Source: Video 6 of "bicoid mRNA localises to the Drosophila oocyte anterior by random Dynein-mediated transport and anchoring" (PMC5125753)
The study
Bcd mRNA is known to accumulate at the anterior of the Drosophila oocyte during oogenesis. The authors use live imaging, bleaching, photo-conversion and super-resolution microscopy to ask how it gets there and what keeps it there, mainly at stage 9.

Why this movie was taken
To follow bcd mRNA and microtubules together in cultured stage 9 egg chambers, with or without the microtubule-depolymerising drug Colcemid. Top row: mock control. Bottom row: Colcemid, 400 µg/ml. Left column: merge; middle: Tau-GFP (microtubule-binding protein; green in merge); right: bcd*Tomato (red in merge). bcd*Tomato is RNA carrying the bcd 3'UTR and MS2 stem-loops, bound by MCP-Tomato; the MCP-Tomato construct includes a nuclear localisation signal, so not all red signal need be RNA. Confocal images every 5 min; the printed clock runs from -15 to 60 min. Colcemid was added 15 min after imaging began, so presumably at clock time 0. Scale bar 50 µm.

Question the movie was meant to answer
How do the Tau-GFP and bcd*Tomato signals in the oocyte behave over time, with and without Colcemid?

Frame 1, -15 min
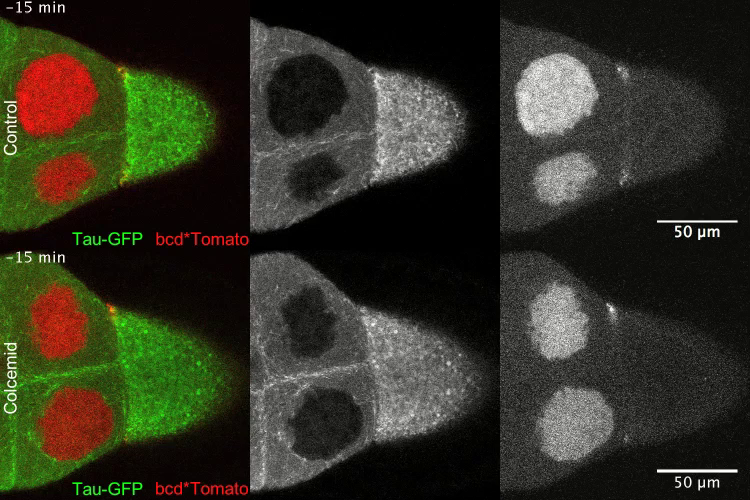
Each egg chamber pairs large nurse cells with the oocyte, whose anterior face abuts them and whose posterior end tapers away; the follicle cells around the oocyte are essentially unlabelled. From other work, nurse cells transcribe bcd and pass it through ring canals into the oocyte, where dynein carries it along microtubules. At stage 9 many microtubules grow from the anterior and lateral cortex, so minus-end-directed transport favours the anterior. Colcemid binds tubulin and blocks polymerisation, so it will test whether RNA already at the anterior needs microtubules to stay there.

Before the drug, both oocytes already hold localised bcd*Tomato. The control has foci at both anterior corners, joined by a faint line along the anterior margin; the oocyte to be treated has one strong corner focus and a much weaker one opposite. This optical section probably cuts a ring of RNA around the anterior edge. The bright nurse cell nuclei mostly reflect MCP-Tomato imported by its nuclear localisation signal, so they do not measure bcd RNA.

Tau-GFP labels a dense meshwork in both oocytes, with short filaments resolvable in the control, and longer fibres in the nurse cells, especially along their shared border. Its diffuse component probably includes Tau not bound to microtubules.

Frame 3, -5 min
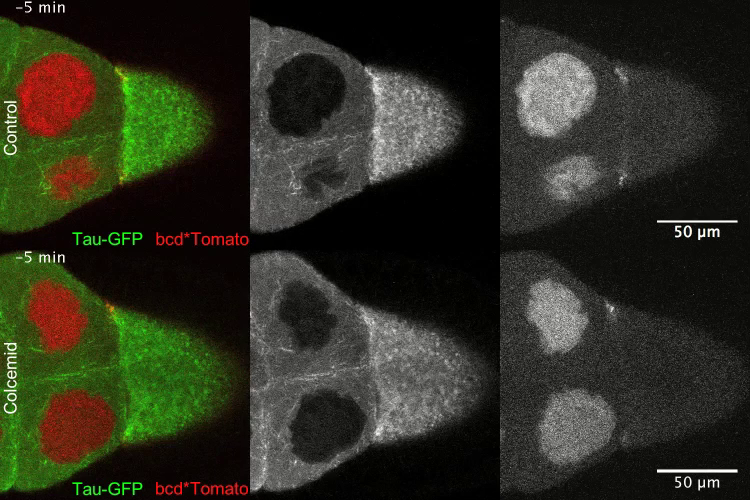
Before the drug, both oocytes keep their bcd*Tomato at the anterior while the microtubule network around it remodels. The corner foci stay in place over these 10 minutes, and none of the signal visibly spreads into the oocyte interior. The short Tau-GFP filaments and bright spots are arranged differently each time, as expected if individual microtubules grow, shrink and are moved by cytoplasmic flow within minutes. A stable RNA pattern over such a changing network could reflect anchoring or continual redelivery by dynein; the baseline cannot separate them.

In the oocyte awaiting Colcemid, Tau-GFP now stands out more along the anterior margin, especially near the strong RNA focus, while that focus looks somewhat dimmer. Neither can be a drug effect. The neighbouring nurse cell nuclei also change outline, most clearly the smaller control one, which now looks deeply lobed, so the optical section has probably shifted slightly. Modest later changes in focus brightness therefore need caution.

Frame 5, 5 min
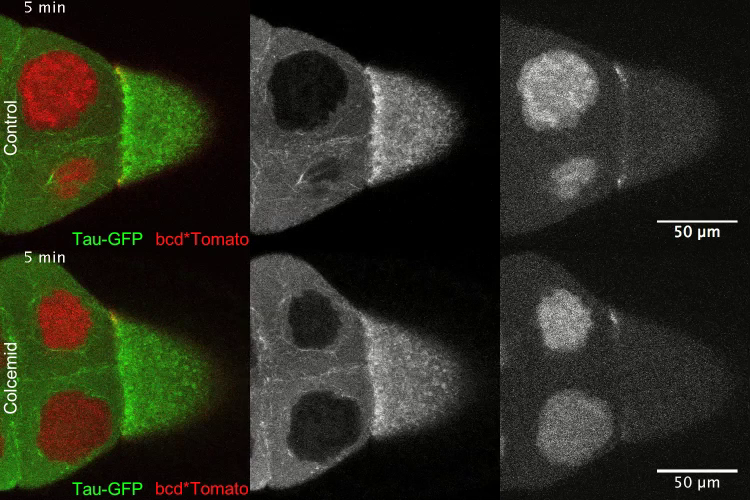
Five minutes into Colcemid, the treated oocyte still holds its bcd*Tomato at the strong anterior corner and keeps most of its visible microtubules. Tau-GFP is more concentrated along its anterior margin than at baseline, about 1.4 times the oocyte interior against 1.1 before, and round spots persist deeper in the oocyte. In the nurse cells, the fibres that crossed between the two large nuclei at 0 min are sparser, but others now run along the shared border and wrap the nuclei, so the overall fibre contrast is unchanged. Colcemid sequesters tubulin and stops regrowth, so some dynamic microtubules may already be going, but no net loss shows yet.

A shifted section probably explains the rearrangement, because the treated oocyte's posterior tip has faded, its upper nurse cell nucleus is smaller and rounder, and its weaker RNA focus is barely visible. The control nuclei change outline too.

The control keeps both RNA foci, with the faint line between them visible, and its anterior Tau-GFP band has also become more distinct. With microtubules still present in the treated oocyte, the retained RNA does not yet discriminate anchoring from redelivery.

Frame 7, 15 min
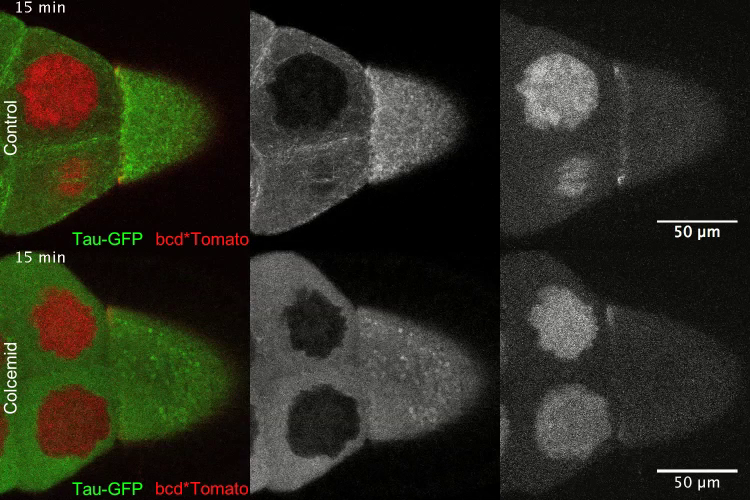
Colcemid has now dismantled most of the visible microtubule network in the treated egg chamber, mainly between 5 and 10 min. The nurse cells lose their perinuclear and border fibres, leaving almost uniform Tau-GFP, and the oocyte loses its anterior band and meshwork. Tau released from microtubules probably supplies much of this diffuse signal. Since the control retains both structures, this is a drug effect. The round spots deep in the oocyte survive, so they are probably not microtubules; they may be vesicles or yolk, whose particles are autofluorescent in oocytes (PMC4943857).

The treated oocyte nevertheless retains bcd*Tomato at its anterior corner. The focus is more drawn out along the margin, with a lower peak but about the same total signal as at 5 min, so RNA release is not needed to explain the change; a shifted section would do, since the oocyte's outline is longer and the control's upper focus also weakens. The weaker focus at the opposite corner is clear again at 10 min, after the filaments have gone, then dims by 15 min. Continual redelivery along an extensive network therefore looks less necessary over these minutes, but short or Tau-poor microtubules could remain. The upper nurse cell nucleus is ruffled again, much as it was at 0 min, so this need not be a drug effect.

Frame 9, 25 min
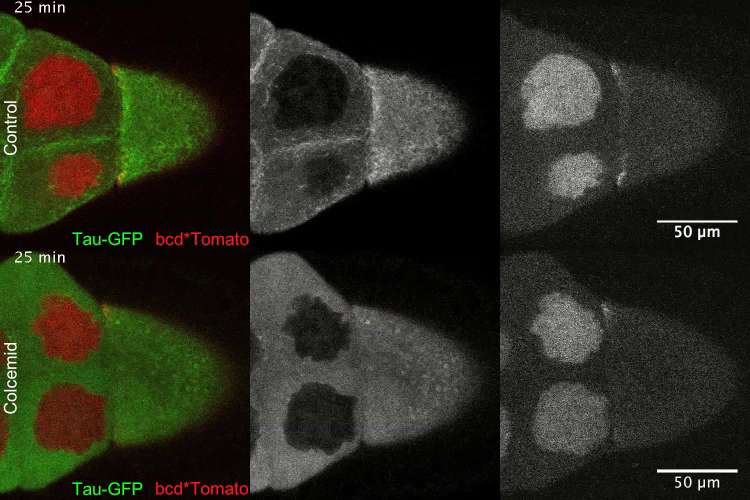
The treated oocyte keeps bcd*Tomato at its anterior corner about 15 minutes after losing most visible microtubules. The focus gathers from a broad, faint patch at 20 min into a compact, slightly forked one at 25 min; its peak has risen since 15 min while its total signal has stayed about level. That argues against steady RNA release and makes a shifted section more likely for the earlier loss of peak brightness. No Tau-GFP filaments return, so rapid redelivery along an extensive network is an increasingly poor explanation. The RNA is probably anchored at or near the cortex, although large, slowly diffusing particles or residual short microtubules could also delay its loss.

The round Tau-GFP spots in this oocyte become fewer and dimmer through the interval, though one bright spot now stands out close behind the RNA focus. Their longer survival than the meshwork still suggests something other than ordinary microtubules, but the drug, cytoplasmic movement or focus could explain the decline.

The control retains filaments and both RNA foci. The line between its foci fades while its smaller nurse cell nucleus appears larger, consistent with a changed section rather than RNA loss.

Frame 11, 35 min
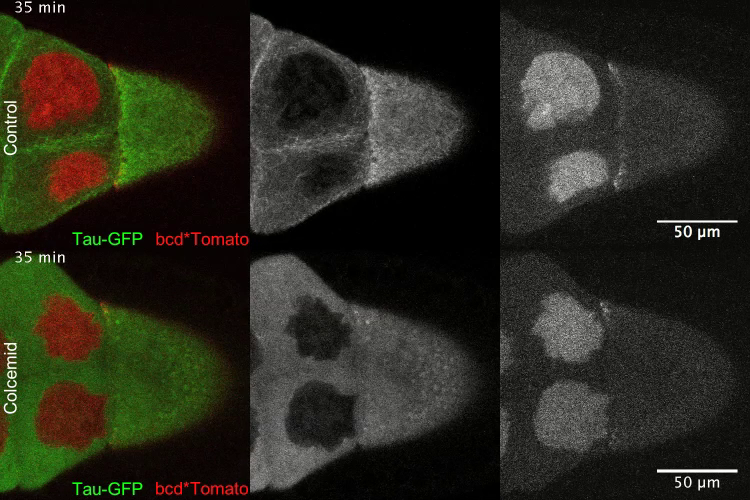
The treated oocyte still holds bcd*Tomato at its anterior corner about 25 minutes after losing most visible microtubules, which strengthens the case for local anchoring. The focus passes from a compact forked patch through a thin streak to a small cluster of puncta, with little change in total signal, and none visibly spreads inward. RNA particles may be rearranging on the cortex, but focus shifts could produce the same change. Faint specks also mark the opposite corner, barely above noise. Tau-GFP shows no filament regrowth, so tubulin probably remains blocked. The round oocyte spots go on declining, more slowly, while a few bright Tau-GFP spots stand beside the RNA.

The control keeps its anterior Tau-GFP band and both RNA foci, and the faint line between them persists. Its larger nurse cell nucleus gains a bright MCP-Tomato spot at 30 min that is still there at 35 min. This could be nascent tagged RNA or MCP-Tomato accumulation, but a faint Tau-GFP ring appears at the same place inside the nucleus, which favours a nuclear fold entering the section.

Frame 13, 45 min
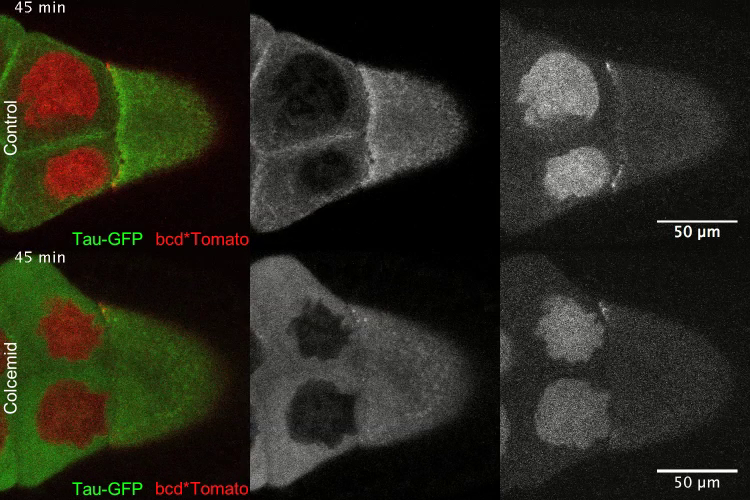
The treated oocyte still holds bcd*Tomato at its anterior corner about 35 minutes after losing most visible microtubules, further favouring anchoring over redelivery. The cluster of puncta becomes a short, forked streak along the margin, but no signal visibly spreads inward. A few bright Tau-GFP spots persist here, one overlapping the RNA. In other Colcemid-treated oocytes, Tau-GFP collects on cortical Patronin/Shot foci that hold drug-resistant microtubule minus ends (PMC4943857), so the spots at the margin may be such remnants rather than the round structures seen deeper; without a Patronin marker this is a guess. It matters, because the RNA could be held by microtubule stumps even though the network has gone. The signal at the opposite corner stays faint, little above noise.

The control keeps RNA at both corners, the faint line between them and a sharper anterior Tau-GFP band. Its nurse cell border narrows from splayed fibres to a cleaner line, so the section probably now cuts that border more squarely.

The bright MCP-Tomato spot in the control nucleus fades by 45 min, which makes a passing nuclear fold at least as plausible as nascent tagged RNA.

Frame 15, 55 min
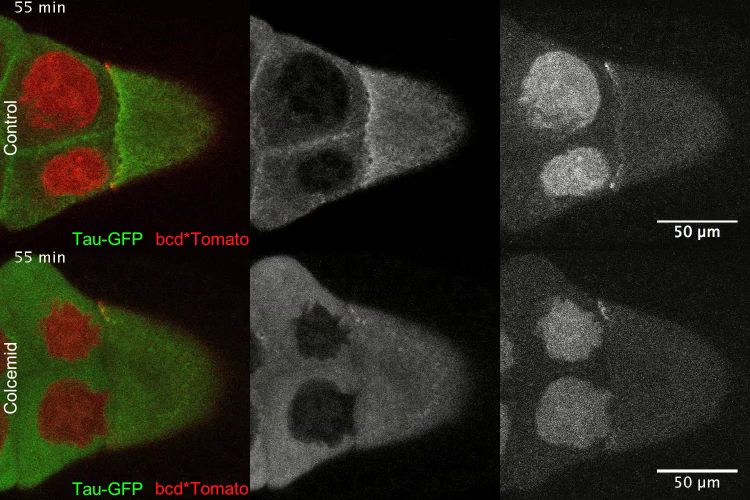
The treated oocyte still holds bcd*Tomato at its anterior corner about 45 minutes after losing most visible microtubules, with no sign of recovery in the Tau-GFP network. The RNA stays in a short forked streak, at least as distinct as at 45 min, and none visibly spreads inward. Rapid leakage from the corner should have weakened it by now, so anchoring at or near the cortex remains the best explanation, although this single optical section cannot show that the total amount is unchanged.

The round Tau-GFP spots deeper in the treated oocyte fade further. The brightest spot behind the RNA loses about half its contrast at 50 min and only partly recovers, but the two at the margin, one overlapping the RNA and one at the end of the streak, are about as bright as at 45 min or brighter. Those two therefore remain possible microtubule remnants that could help to hold the RNA.

The control keeps its anterior Tau-GFP band and fine filaments. Both of its RNA foci remain streaks of about 16 to 18 µm along the margin, little changed since 45 min.

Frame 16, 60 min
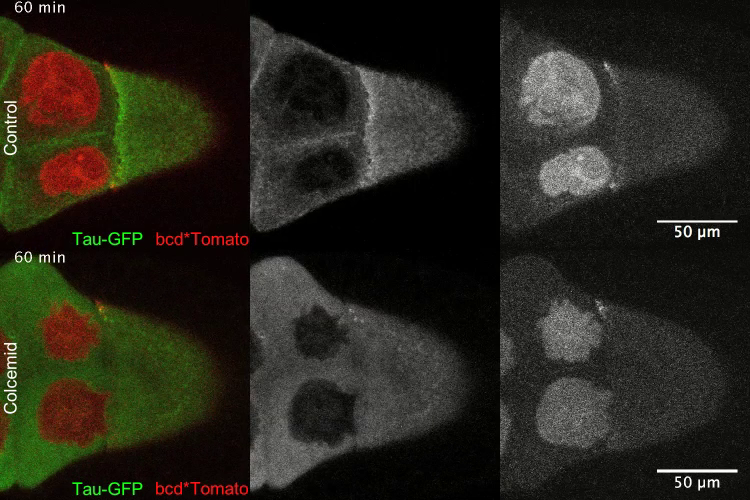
The treated oocyte ends the movie with bcd*Tomato still at its anterior corner, about 50 minutes after losing most visible microtubules and with no filaments regrown. The forked streak shortens slightly to a more compact group of puncta with the same total signal, and none visibly spreads inward. The control's lower focus also becomes more compact, so a section shift could explain both. Together the series favours RNA held at or near the cortex without an extensive microtubule network; it does not show how the RNA got there or what anchors it.

The Tau-GFP spots beside the treated RNA are about as bright as at 55 min. One overlaps the RNA and another sits at the end of the streak, leaving drug-resistant microtubule remnants possible.

The control keeps its anterior Tau-GFP band and both RNA foci. Its smaller nurse cell nucleus becomes notched, with a ring-like internal outline, probably a fold entering the section.

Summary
In the stage 9 egg chamber, nurse cells supply bcd RNA to the oocyte, where, from other work, dynein carries it along microtubules. In this movie, bcd*Tomato already sits at the anterior corners at -15 min, while the Tau-GFP network around it remodels between frames. The control keeps its microtubules and both RNA foci to 60 min, and its Tau-GFP becomes more concentrated along the anterior margin.

Colcemid leaves the network largely intact at 5 min. Most visible filaments disappear between 5 and 10 min in both nurse cells and oocyte, leaving largely diffuse Tau-GFP, and none regrow by 60 min. The strong RNA focus nevertheless stays at its corner for about 50 more minutes. It loses about half its signal before the drug, then changes little from 5 min on. It varies between streak and puncta, partly because the section shifts, without visibly spreading inward. An extensive microtubule network therefore seems unnecessary for retention over this period, and cortical anchoring is the likeliest explanation. Very slow diffusion or residual microtubules remain possible; in other Colcemid-treated oocytes, stable minus ends survive in cortical foci (PMC4943857).

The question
The movie answers the descriptive question clearly for the strong focus, in one egg chamber per condition. Control Tau-GFP filaments and bcd*Tomato foci persist together (-15 to 60 min). With Colcemid, Tau-GFP becomes mostly diffuse while bcd*Tomato remains anterior (compare 5 with 25, 45 and 60 min).

It answers only partly whether RNA is anchored. The treated oocyte's weaker opposite focus almost vanishes at 5 min, is clear again at 10 min, and from 25 min leaves only a faint excess at that corner, so firm evidence for retention comes from one corner. The main dimming comes before the drug, while nuclear MCP-Tomato also fades, so bleaching and focus change probably explain much of it; modest later RNA loss cannot be excluded. Diffuse signal in the oocyte interior rises slightly late in both conditions, and MCP-Tomato signal is not a direct measure of RNA amount. The movie cannot identify an anchor or show how RNA arrived.

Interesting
1. The treated nurse cell nucleus nearer the weaker RNA focus forms pointed corners on its oocyte-facing side from 25 min and keeps them to 60 min. Microtubules may balance actin or flow forces on the nuclear envelope. Confidence is low, because the other treated nucleus was already ruffled before the drug and control nuclei also become lobed. Three-dimensional imaging of the envelope and actin, with Colcemid alone or plus latrunculin, would test this.

2. Tau-GFP is brighter in the oocyte than in nurse cells before treatment, but reaches parity by 10 min in Colcemid and falls to about 0.8 of the nurse cell level by 25 min. The control ratio also drifts down, from about 1.6 to 1.2 over the movie, but hardly changes between 0 and 10 min. Microtubule binding may retain Tau in the oocyte, with freed Tau then exchanging through ring canals. The rapid drop is probably drug-related; the later drift need not be, and the mechanism is a guess. Photo-converting Tau in one compartment and tracking it would test it, alongside a free fluorescent protein.

3. Several Tau-GFP puncta persist beside the treated RNA focus to 60 min, one overlapping it. They could be the Colcemid-resistant Patronin/Shot foci known to gather Tau-GFP at the cortex (PMC4943857), or vesicles or yolk. Their presence is fairly certain; their identity and any link to RNA are not. Co-imaging tubulin, Patronin and membrane markers at super-resolution, then ablating them, would help.

